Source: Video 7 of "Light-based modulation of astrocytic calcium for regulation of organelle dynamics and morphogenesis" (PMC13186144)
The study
The authors use brief mercury-lamp illumination to evoke calcium signals in cultured primary rat cortical astrocytes. A short, weak exposure is used to evoke local calcium spikes and a longer, stronger one to evoke cell-wide waves. They film organelles at the same time to ask how each calcium pattern relates to organelle transport.

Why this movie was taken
It is the mitochondria example for the short exposure (4 s, 7.3–9 mW, GFP filter set), one of a series covering several organelles. Astrocytes co-express the calcium sensor GCaMP6f (green, brighter when calcium rises) and an mCherry mitochondrial marker (magenta). The related figure analyses astrocytic processes. Single panel, live Airyscan Fast imaging, one frame every 0.5 s; the printed clock runs from 115 s to 179 s. Scale bar 5 µm. The paper does not state when the lamp exposure falls on this clock, so it is unsure whether any of the clip precedes it.

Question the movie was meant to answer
How do mitochondria behave during the period of local calcium activity, and is there any relation in time or place between the green signal and their movement?

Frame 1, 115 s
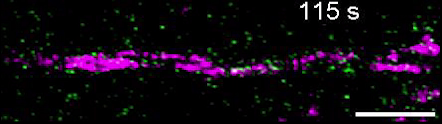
This is a stretch of a cultured astrocyte process roughly 28 µm long, with its mitochondria strung along it in a narrow file. In astrocytes and neurons, mitochondria travel on microtubules, pulled by kinesin and dynein through Miro–TRAK adaptors. They supply ATP locally and take up calcium. In other work, raised cytosolic calcium, acting partly through Miro's EF-hands, halts them, which could hold them where ion pumping demands ATP. Calcium can enter through the plasma membrane or leave the ER through IP3 receptors. The brief lamp exposure is meant to evoke local spikes, so the test is whether mitochondria pause, start or reshape where and when GCaMP6f brightens.

At 115 s the mitochondria are unevenly spread: a dense group about 4–5 µm long, probably several packed side by side, gives way to thinner, tubular or fragmented pieces separated by sparse gaps. GCaMP6f shows no process-wide rise. Its signal is scattered specks, slightly denser around the thin mid-process mitochondria. Similar specks lie well away from the file, so many are probably detector noise near baseline, and that slight enrichment may only reflect more sensor in the process. Calcium therefore looks low, but this need not be a pre-exposure state, and one frame cannot show which mitochondria are moving.

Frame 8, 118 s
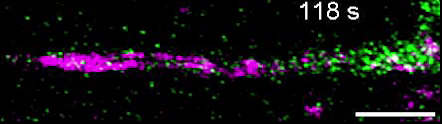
Calcium has just risen at the branched end of the process, far from the dense mitochondrial group. GCaMP6f stayed near baseline until about 118 s, when a small cluster brightened in the side branch. Half a second later it filled the branch and the adjoining 5–6 µm of process, fading toward mid-process while the dense group's end stayed quiet. This gradient suggests calcium is spreading in from the branch or from beyond the field. IP3-receptor release amplified by calcium is plausible, but plasma-membrane influx is not excluded, nor is it clear yet whether this will remain local.

Before calcium reaches it, a small mitochondrion is already travelling. It leaves the mid-process strand at about 116 s and covers roughly 2.4 µm toward the branch by 118 s, bunching into a compact body as it goes. Near 1 µm/s, this fits motor transport at baseline calcium, and it puts a moving organelle in the path of the rise. The dense group's outer edge also extended about 1–2 µm, while a roughly 3 µm tubule at the branched end held its place. The tubule now looks broken up, but bright GCaMP6f overlaps it, so fission cannot be inferred.

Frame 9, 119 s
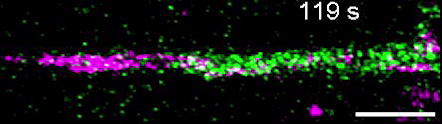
Calcium is sweeping along the process from the branched end toward the dense mitochondrial group, supporting the earlier reading that it entered from that side. In the half second since the last frame the GCaMP6f front advanced roughly 8–10 µm, close to 17 µm/s, past the mid-process mitochondria, and now stops just short of the still-quiet dense group. The newly reached stretch is at least as bright as the branched end. Passive diffusion should slow and weaken with distance, so local amplification is likelier, probably calcium-triggered release through IP3 receptors on ER along the process. The signal has outgrown a single spot, but this field cannot show whether it is cell-wide.

Mitochondria are not being carried with the front, which runs against the one moving mitochondrion: the dense group stays in place. The small traveller bound for the branch is now covered by GCaMP6f and hard to outline, though its marker signal lies about 0.5 µm further on, so an instant halt is not evident. At the branched end, a continuous tubule is visible again, so its earlier broken look was probably not fission.

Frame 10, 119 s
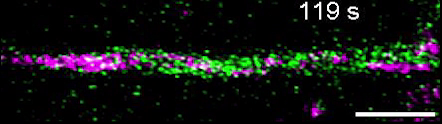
The calcium wave has now reached the dense mitochondrial group, while the stretch behind the front has begun to dim. In about half a second GCaMP6f advanced another 5 µm or so and now overlaps the inner part of the group, with weaker signal along its margins. The front is slower than in the previous half second, perhaps 11 against 17 µm/s, so regeneration may be failing as it nears the group, though two steps give only a rough estimate. Nearly the whole visible process has now been engaged, so the rise is no longer confined to a microdomain here.

From mid-process to the branched end, GCaMP6f has become patchier. Cytosolic calcium is probably starting to fall there as SERCA and plasma-membrane pumps remove it. Mitochondrial uptake could contribute, but this cytosolic sensor cannot show it, and one dimmer frame is only a first hint.

The dense group holds its position as calcium arrives. The small mitochondrion travelling toward the branch is distinct again, about 1 µm beyond where the wave met it, so it kept going in raised calcium. The branched-end tubule remains continuous, further weakening fission.

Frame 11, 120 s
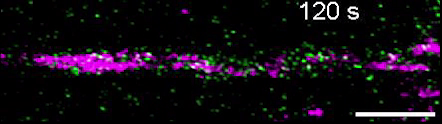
The process is now clearing its calcium almost everywhere at once. GCaMP6f has fallen close to baseline from mid-process to the branched end within a second, leaving only slightly enriched specks. This confirms the decline suspected earlier, and puts the transient at only about two seconds. The wave does not brighten the dense mitochondrial group further or emerge beyond it, so it probably died out there. Release must have stopped nearly simultaneously along the process while SERCA and plasma-membrane pumps, with buffers, removed calcium. The fall approaches GCaMP6f's own off-rate, so true clearance may be faster still.

The small outward-moving mitochondrion has advanced about 1.5 µm since calcium reached mid-process, so the transient did not arrest it within this time. Larger mid-process strands and the branched-end tubule remain in place, neither swept along nor visibly fragmented. The dense group now appears 1–2 µm longer on its mid-process side. Loss of overlapping GCaMP6f could explain this, as could a slight focus change, since mitochondria look brighter elsewhere too. Real extension or regrouping needs later frames.

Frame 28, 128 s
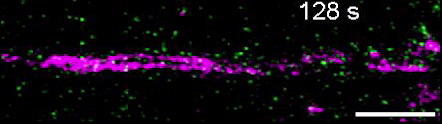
The process stays quiescent for about eight seconds after the transient. GCaMP6f remains near baseline and no second wave appears, so release has stopped and clearance has held calcium low.

Mitochondrial remodelling continues without any ongoing calcium signal. The dense group's mid-process side fills in unevenly: thin strands bridge toward the mid-process clump, loosen, then form a nearly continuous, partly double strand about 10–11 µm long by 128 s. Because this end keeps its extension without calcium overlap, unmasking alone no longer explains it. Sliding or stretching along microtubules is plausible, but focus may contribute and overlap does not prove fusion.

At the branched end, a small mitochondrion beside the stationary tubule appears to shift about 1 µm toward mid-process, mostly by 125 s. About 0.2 µm/s fits motor transport, though its identity is tentative. This argues against a lasting arrest of all mitochondria, but rearrangement also preceded the wave, so calcium need not have triggered it.

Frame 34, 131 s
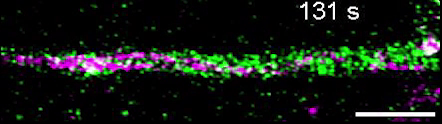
The astrocyte process fires a second calcium transient about 12 s after the first, so release sites or entry pathways have recovered by now. This one starts differently: at 130 s GCaMP6f first rises weakly around the dense mitochondrial group and the adjacent mid-process, while the branched end is still near baseline. Half a second later nearly the whole visible process is bright, most strongly from mid-process to the branched end. The recruitment is too fast to give a clear front. It could be a rapid wave starting near the dense group, or near-synchronous release at several sites, perhaps with plasma-membrane influx. The calcium source is therefore not fixed at the branched end.

Mitochondria again do not trigger or follow the signal in any obvious way. The strand beside the dense group gaps and reconnects before calcium rises, which is probably flicker or focus rather than fission and fusion. The dense group and branched-end tubule hold their places as GCaMP6f brightens. Whether smaller mitochondria pause cannot be judged from a single bright frame.

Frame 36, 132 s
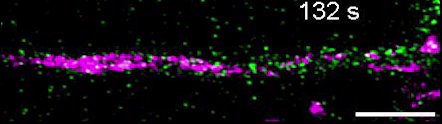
The process is ending its second calcium transient, again about two seconds after onset, but this time clearance is staggered. GCaMP6f fades first around the dense mitochondrial group, while mid-process to the branched end stays bright for another half second. That stretch then falls sharply too, leaving weak residual signal spread from mid-process toward the branch. The end that rose first thus dims first, which fits a fast wave running from the dense group toward the branch. However, the dense group's end also had the weaker peak, so it could simply reach baseline sooner under similar SERCA and plasma-membrane pumping.

Mitochondria keep their places through the rise and fall: the dense group, the branched-end tubule and the short pieces between them shift by no more than frame-to-frame flicker. An isolated mitochondrion outside the process also looks larger and brighter, where no GCaMP6f could mask it, so a focus change probably contributes to the dense group's fuller look. No calcium-linked stop or start is evident, but no mitochondrion was visibly running when this transient began, so it does not test arrest.

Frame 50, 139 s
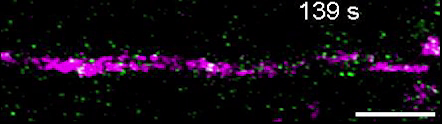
The process has cleared its second calcium transient and is quiescent again. GCaMP6f along the process is close to baseline by 133 s, with only scattered specks through 139 s. The end that dimmed last therefore finished clearing within about a second, as expected if release had stopped and pumps were unopposed.

In this calm period, mitochondria show mostly small, local movements. The branched-end tubule lengthens or slides about 0.5 µm toward the branch by 134 s and roughly keeps that position, close to the limit of flicker. A small neighbour appears to touch the tubule's mid-process end around 135–136 s, then looks separate by 139 s. Brief contact, even kiss-and-run fusion, is possible, but overlap without matrix exchange cannot show it.

The dense group stays anchored while its mid-process strands loosen and rejoin, as they did before calcium rose. No lasting stop or surge in transport follows this transient here.

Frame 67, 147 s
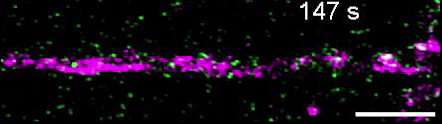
A mitochondrion runs inward from beyond the dense group while calcium along the astrocyte process stays near baseline. It enters at the far edge of the field at about 140 s, reaches the dense group by 142 s, emerges on its mid-process side near 145 s and is entering the mid-process clump by 147 s. This is roughly 10–11 µm at about 1.2–1.5 µm/s, sustained motor transport past a crowd of near-stationary mitochondria, so the dense group does not block the track. Identity inside the group is inferred from its matching speed and direction on both sides.

The opposite end also becomes mobile. The tubule's small neighbour withdraws roughly 1 µm toward mid-process between about 142 and 144 s. The mitochondrial mass at the branch then bulges toward the process from about 145 s, narrows, and releases a compact body that covers about 2.3 µm in two seconds and lies against the branched-end tubule at 147 s. At about 1.2 µm/s this too fits motor pull.

GCaMP6f overlaps this compact body at 147 s. That could be a very local calcium rise, or signal the body carries. The dense group's core remains in place.

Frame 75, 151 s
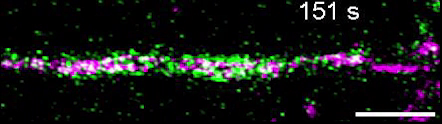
The astrocyte process launches a third calcium transient, about 21 s after the second began, again from the dense-group side. Around 151 s GCaMP6f first rises weakly along the dense mitochondrial group, then half a second later both group and mid-process are bright, mid-process at least as strongly as in either earlier transient. The branched-end tubule is still uncovered, so calcium entry or release has reactivated near the same end as last time. Spread toward the branch can't yet be judged.

Two mitochondria converge on the stretch beyond mid-process from opposite sides. The mitochondrion that passed the dense group slows among the mid-process clump until about 149.5 s; probably the same one then leaves it at about 2 µm/s and is already running as calcium rises around it. The compact traveller leaves the tubule, moves about 2 µm toward mid-process at roughly 0.6 µm/s, and slows by 150 s, before GCaMP6f visibly rises, so this transient did not stop it; docking or tethering is possible. The GCaMP6f signal overlapping the traveller moves with it, weakening the earlier idea of a calcium hotspot fixed at the tubule.

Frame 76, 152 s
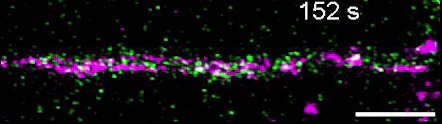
The third calcium transient is already collapsing, and it has reached less of the visible process than the first two. GCaMP6f falls sharply along the dense mitochondrial group and mid-process within about a second of first brightening, leaving residual signal mainly at mid-process, where it had peaked. No comparable rise appears around the branched-end tubule, which gains only a few specks near its inner end. Since mid-process was at least as bright as before, stores there were not evidently run down; more probably the sites nearer the branch were still refractory, or release ended before they were recruited. A brief rise between frames at the branch could still have been missed.

One mitochondrion runs straight through this transient. The body that left the mid-process clump advances another micrometre or so toward the branch, about 3 µm in the 1.5 s spanning the rise and peak, so calcium bright enough to light GCaMP6f around it did not halt it at once. The dense group and the compact traveller hold their places, the traveller still overlapped by signal while the process dims, so that overlap probably does not report cytosolic calcium alone. The tubule's inner end looks shorter, but this is within earlier flicker.

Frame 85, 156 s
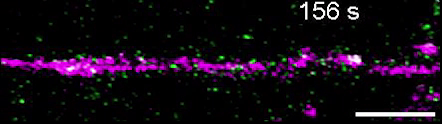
The third calcium transient ends without reaching the branched end. GCaMP6f along the dense mitochondrial group and mid-process fades to near baseline by 153–154 s, and no rise follows around the branched-end tubule, so recruitment probably failed there rather than being delayed. Some signal keeps flickering in the side branch, either weak activity of its own or simply more sensor there.

The running mitochondrion stops only now. It continues about 1.5 µm further toward the branch until about 153 s, slips back roughly 0.8 µm by 154 s, and then stays within a fraction of a micrometre, changing shape, to 156 s. Its halt comes about two seconds after calcium began to rise and as calcium falls, close to the docked traveller. A delayed calcium effect on Miro cannot be excluded, but tethering, motor loss or an obstacle there would look the same, and the peak itself did not stop it.

The earlier traveller stays put. It still carries overlapping signal at 156 s, when the process is near baseline, further weakening a cytosolic-calcium explanation. The tubule's outer tip extends toward the branch only at 156 s, which remains tentative.

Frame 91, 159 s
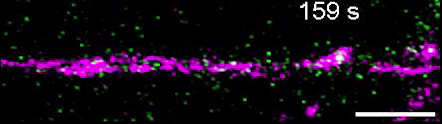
Two mitochondria converge beyond mid-process while calcium stays near baseline, so this transport needs no visible calcium rise. The mitochondrion that halted at about 153 s, after its long run from beyond the dense group, moves on. It reaches out a thin strand at 157 s, then covers about 1.5–2 µm in 1–1.5 s to meet the earlier traveller by 158.5 s, so its arrest lasted only about four seconds. The strand suggests pulling from the leading tip. The traveller then shifts nearly 1 µm back toward mid-process, so its docking was temporary. The two now form one elongated body, which could mean tethering, fusion or simple overlap.

The overlapping signal stays with this body as it moves. The dense group and tubule are as bright in the mitochondrial marker without such signal, so bleed-through is unlikely; something the traveller carries, such as autofluorescent material, fits better than a calcium microdomain.

At the branch, mitochondrial material reaches down from the mass to the tubule's outer end at 157–158.5 s, leaving a thin strand between them by 159 s. The dense group stays in place. With some regions mobile and others still at the same low GCaMP6f signal, local motor engagement or anchoring probably decides which mitochondria move here.

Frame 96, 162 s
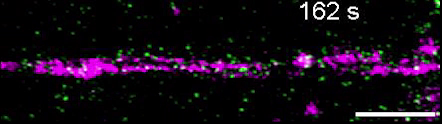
The two mitochondria that met beyond mid-process have come apart, so their contact was not lasting fusion; tethering, brief contact or simple overlap fits better. Calcium stays near baseline. The traveller, identified by the overlapping signal it still carries, moves steadily toward mid-process, about 2.2 µm in 2.5 s. That sustained run of roughly 0.9 µm/s, without obvious reversals, is strong evidence for motor-driven transport.

Its partner stays behind until about 161 s, then stretches along the process toward the branched-end tubule. If identities are right, the two have passed each other in opposite directions, suggesting kinesin and dynein are both active in this short stretch, although microtubule polarity is unknown.

A third mitochondrion comes the other way to meet it. A piece of the strand that reached down from the branch mass separates at about 160 s and travels roughly 2 µm toward mid-process alongside the tubule, lying at the tubule's inner end by 162 s. The material nearly touching the partner there is therefore probably this incoming piece, not the partner's own tip. The dense group keeps its place. Active transport at low calcium is compatible with calcium-dependent arrest but does not demonstrate it.

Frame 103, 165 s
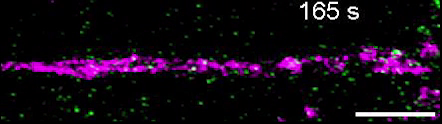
Mitochondrial transport near the branched end continues in short runs while calcium stays low along the process. The traveller's fast run stops at about 162 s: it holds within roughly 0.2 µm until 164 s, then creeps about 0.5 µm toward mid-process by 165 s. Since GCaMP6f shows no process-wide rise at the stop, a visible calcium transient was not needed for this pause. Motor detachment, opposing motors or brief tethering could each explain it.

Its partner shifts the other way. Its bulk advances about 1.5 µm toward the branch between about 164 and 165 s, leaving thin, broken material behind, and comes to lie near the tubule's inner portion. The piece that had come from the branch mass meets it there at about 163 s and then turns back: the thickening alongside the tubule moves roughly 1 µm toward the branch by 165 s. The two overlap enough at 163 s that their identities could be exchanged, and overlap does not show fusion.

A compact GCaMP6f spot appears beside them at 165 s; a local calcium rise is possible, but it is one frame and comes after the movement. The dense group remains in place.

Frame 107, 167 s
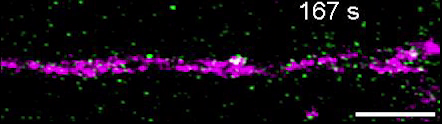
The traveller resumes and accelerates toward mid-process while calcium stays low, so its stop at 162 s was only a pause. Recognisable by the overlapping signal it still carries, it advances about 0.6–0.8 µm per frame at first, then about 1.2 µm, covering roughly 3.5 µm and leaving a gap behind. By 167 s it lies along the flank of the mid-process clump, still distinct, so this looks like arrival or passing, not fusion. One-way acceleration fits one motor type winning over opposing motors or tethers. Its final 2 µm/s or more is about twice the average reported for moving mitochondria in neuronal dendrites (PMC2670979), but the mitochondrion that ran outward at 150–153 s was as fast. Speed alone therefore does not mark it as another organelle; its carried signal still leaves a mitophagic body or an attached lysosome possible.

The compact GCaMP6f spot near the tubule does not spread into a transient. Beside the tubule, a body of mitochondrial material continues toward the branch and joins the branch mass by 167 s. It is either the piece that had left that mass, now returning, or the partner. The dense group remains in place.

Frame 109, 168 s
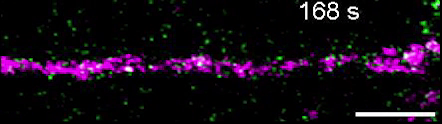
The traveller probably keeps running through the mid-process clump rather than docking there, while calcium along the process stays near baseline. Its raised, compact body shifts about 1.1 µm per frame toward the dense group, roughly 2.2 µm in all, leaving thinner, broken material behind. The 167 s contact was therefore more likely passage than arrival. The steady direction favours one motor type. Identity is less secure here: its overlapping signal weakens sharply before partly returning, and a moving bulge in the clump could look similar.

At the far side of the dense group, new mitochondrial material enters from the field edge and forms a bright, thick mass there by 168 s. It arrives without any calcium rise, and whether it will join the group is not yet clear.

GCaMP6f flickers at the edge of the field beyond the branch, but similar specks have come and gone there for about 20 s, so this is more likely extra sensor or weak ongoing activity than a new calcium rise.

The mitochondrion beside the branch mass gathers into a rounder body without clear further advance. The dense group's core has hardly moved.

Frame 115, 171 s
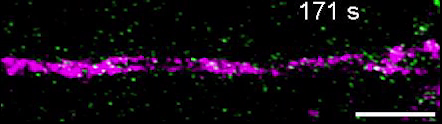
The mitochondrion beside the branch mass reverses and heads toward mid-process while calcium along the process stays low. It stretches back toward the mass until about 170 s, then pulls clear and moves about 1.3 µm in 1–1.5 s before slowing. Near 1 µm/s, this fits motor-driven transport, with the drawn-out shape suggesting tension against a tether. If it is the same body that moved outward earlier, it has switched direction, probably because opposing motors took over.

The traveller probably reaches the dense group. A bulge, again overlapped by signal at about 170 s, appears successively closer to the group, covering some 4–5 µm in two seconds, the same direction and speed as before, and merges with it by 171 s. The strand has always flickered, so this remains an inference.

The dense group itself begins to move. The mitochondrial mass that entered at the field edge stays on its far side and material fills the gap between them, while the group's core creeps about 0.4 µm toward that mass. Slow sliding, or exchange of material with the newcomers, could explain it. GCaMP6f specks persist at the field edge beyond the branch without invading the process, so none of these movements needed a visible calcium transient.

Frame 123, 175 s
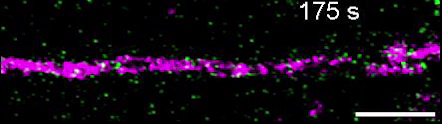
Calcium along the process stays low, about 22 s after the third transient ended, so the clearance pumps are holding baseline and no fourth transient has fired. GCaMP6f specks persist in the side branch and a couple brighten at 175 s, but they don't spread.

The inward run at the branch does not carry on toward mid-process. Its mitochondrial material stays within a 3–4 µm strand beside the branch mass, so the reversal was probably a short back-and-forth excursion, with motor engagement lost or opposed by a tether. The branched-end tubule's outer tip draws back roughly 0.5 µm, leaving a small gap from about 173 s. Their earlier proximity was therefore not stable fusion. A mitochondrion at the field edge elongates about 1 µm toward the mass, but only at 175 s.

The dense group keeps shifting away from the branch: its core moves about 0.5 µm more, roughly 1.2 µm since 167 s, and the material on its far side has become nearly continuous with it. Coming together of the group and the newcomers, by slow transport or by overlap of several mitochondria, is plausible; fusion is not shown. This happens at low GCaMP6f signal, so the group is not permanently tethered.

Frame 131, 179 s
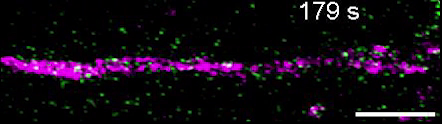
Calcium stays near baseline to the end of the clip. Transients began about 12 and 21 s apart, and none has followed in 28 s since the third, so activity is probably waning, perhaps as light-evoked drive fades. The third was less extensive but at least as bright at mid-process, so gradual store depletion there is not evident. Three events are too few to prove a trend.

Mitochondria at the branch still rearrange. The branch mass stretches to meet the field-edge mitochondrion by 176 s, then its material separates within about a second. Some lies roughly 1.3 µm nearer mid-process and largely stays there; the rest withdraws outward. Opposing motor pull is plausible, but contact was brief and focus may contribute, so fission is unproven. The branched-end tubule looks fainter and broken, within earlier flicker.

The dense group settles. Its core holds the position reached by 174–175 s, about 1.2 µm farther from the branch than before 167 s, now joined with the material that entered beyond it. Overall, mitochondria ran at low calcium, and those already moving when calcium rose kept going; one stopped as the third transient fell, so a short delayed effect remains possible.

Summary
Astrocyte calcium rises when release from ER or entry across the plasma membrane outpaces pumps; mitochondria move on microtubules under motors and tethers. GCaMP6f reports three transients, each lasting about two seconds. The first (118–120 s) swept from the branched end to the dense mitochondrial group at roughly 10–20 µm/s, which suggests regenerative release. The second (130–132 s) appeared first near the dense group and filled nearly the whole visible process. The third (151–153 s) also began there, was at least as bright at mid-process, but never visibly reached the branched end. Calcium then stayed near baseline along the process to 179 s.

Mitochondria range from near-stationary to fast. The longest run began beyond the dense group at 140 s, passed it, slowed among the mid-process clump and, probably as the same mitochondrion, ran on to stop at 153 s: some 19 µm. A compact traveller came from the branch mass at 145 s, met this runner near 158.5 s, passed it, and ran to about 168 s, probably reaching the dense group by 171 s.

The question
The movie answers partly: no transient halted a moving mitochondrion at once. A small mitochondrion kept moving outward as the first wave covered it (118–120 s), and the long runner moved at about 2 µm/s through the third rise and peak. It stopped at 153 s, two seconds after onset, for about four seconds, so a delayed effect is possible from one case. The traveller slowed before that rise, and later pauses, starts and reversals came at low calcium. The second transient met no visible runner. This fits dendrites in the developing cortex, where global calcium transients did not change mitochondrial motility (PMC8423438). Micromolar calcium uncouples Miro1 from kinesin in neurons (PMC2670979), so these brief rises may be too small or too short. The study's companion movie of global waves is described as showing arrest. One process and no certain pre-exposure baseline limit this.

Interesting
1. The dense group is not permanently anchored. Its core held within about 0.3 µm until 166 s, then shifted about 1.2 µm away from the branch in 7–8 s, as mitochondria entered from the field edge and filled its far side. An isolated mitochondrion barely moved, arguing against stage drift. Shift and timing: fairly sure; whether by sliding, tether release or exchange: unsure. Photoactivating part of the group, with and without microtubule depolymerisation, would test it.

2. The starting end changes between transients, and the third stays restricted despite its brightness. Several sites may be excitable, with the branch still refractory. IP3 receptors are the likely source, because the study's companion movie describes lamp-evoked signals as abolished in astrocytes lacking them. Pattern: fairly sure, though 0.5 s sampling limits the second origin; cause of the restriction: a guess. Faster imaging with an ER calcium sensor would help.

3. The traveller carries its own overlapping signal, several times that on equally bright mitochondria, so bleed-through is unlikely. It could be a mitochondrion linked to a lysosome, a mitophagic body or autofluorescent material. Its 2 µm/s is matched by the long runner, so speed does not decide. Moving signal: fairly sure; identity: low. LAMP1 labelling, a pH-sensitive mitophagy reporter and cells lacking GCaMP6f would separate these.

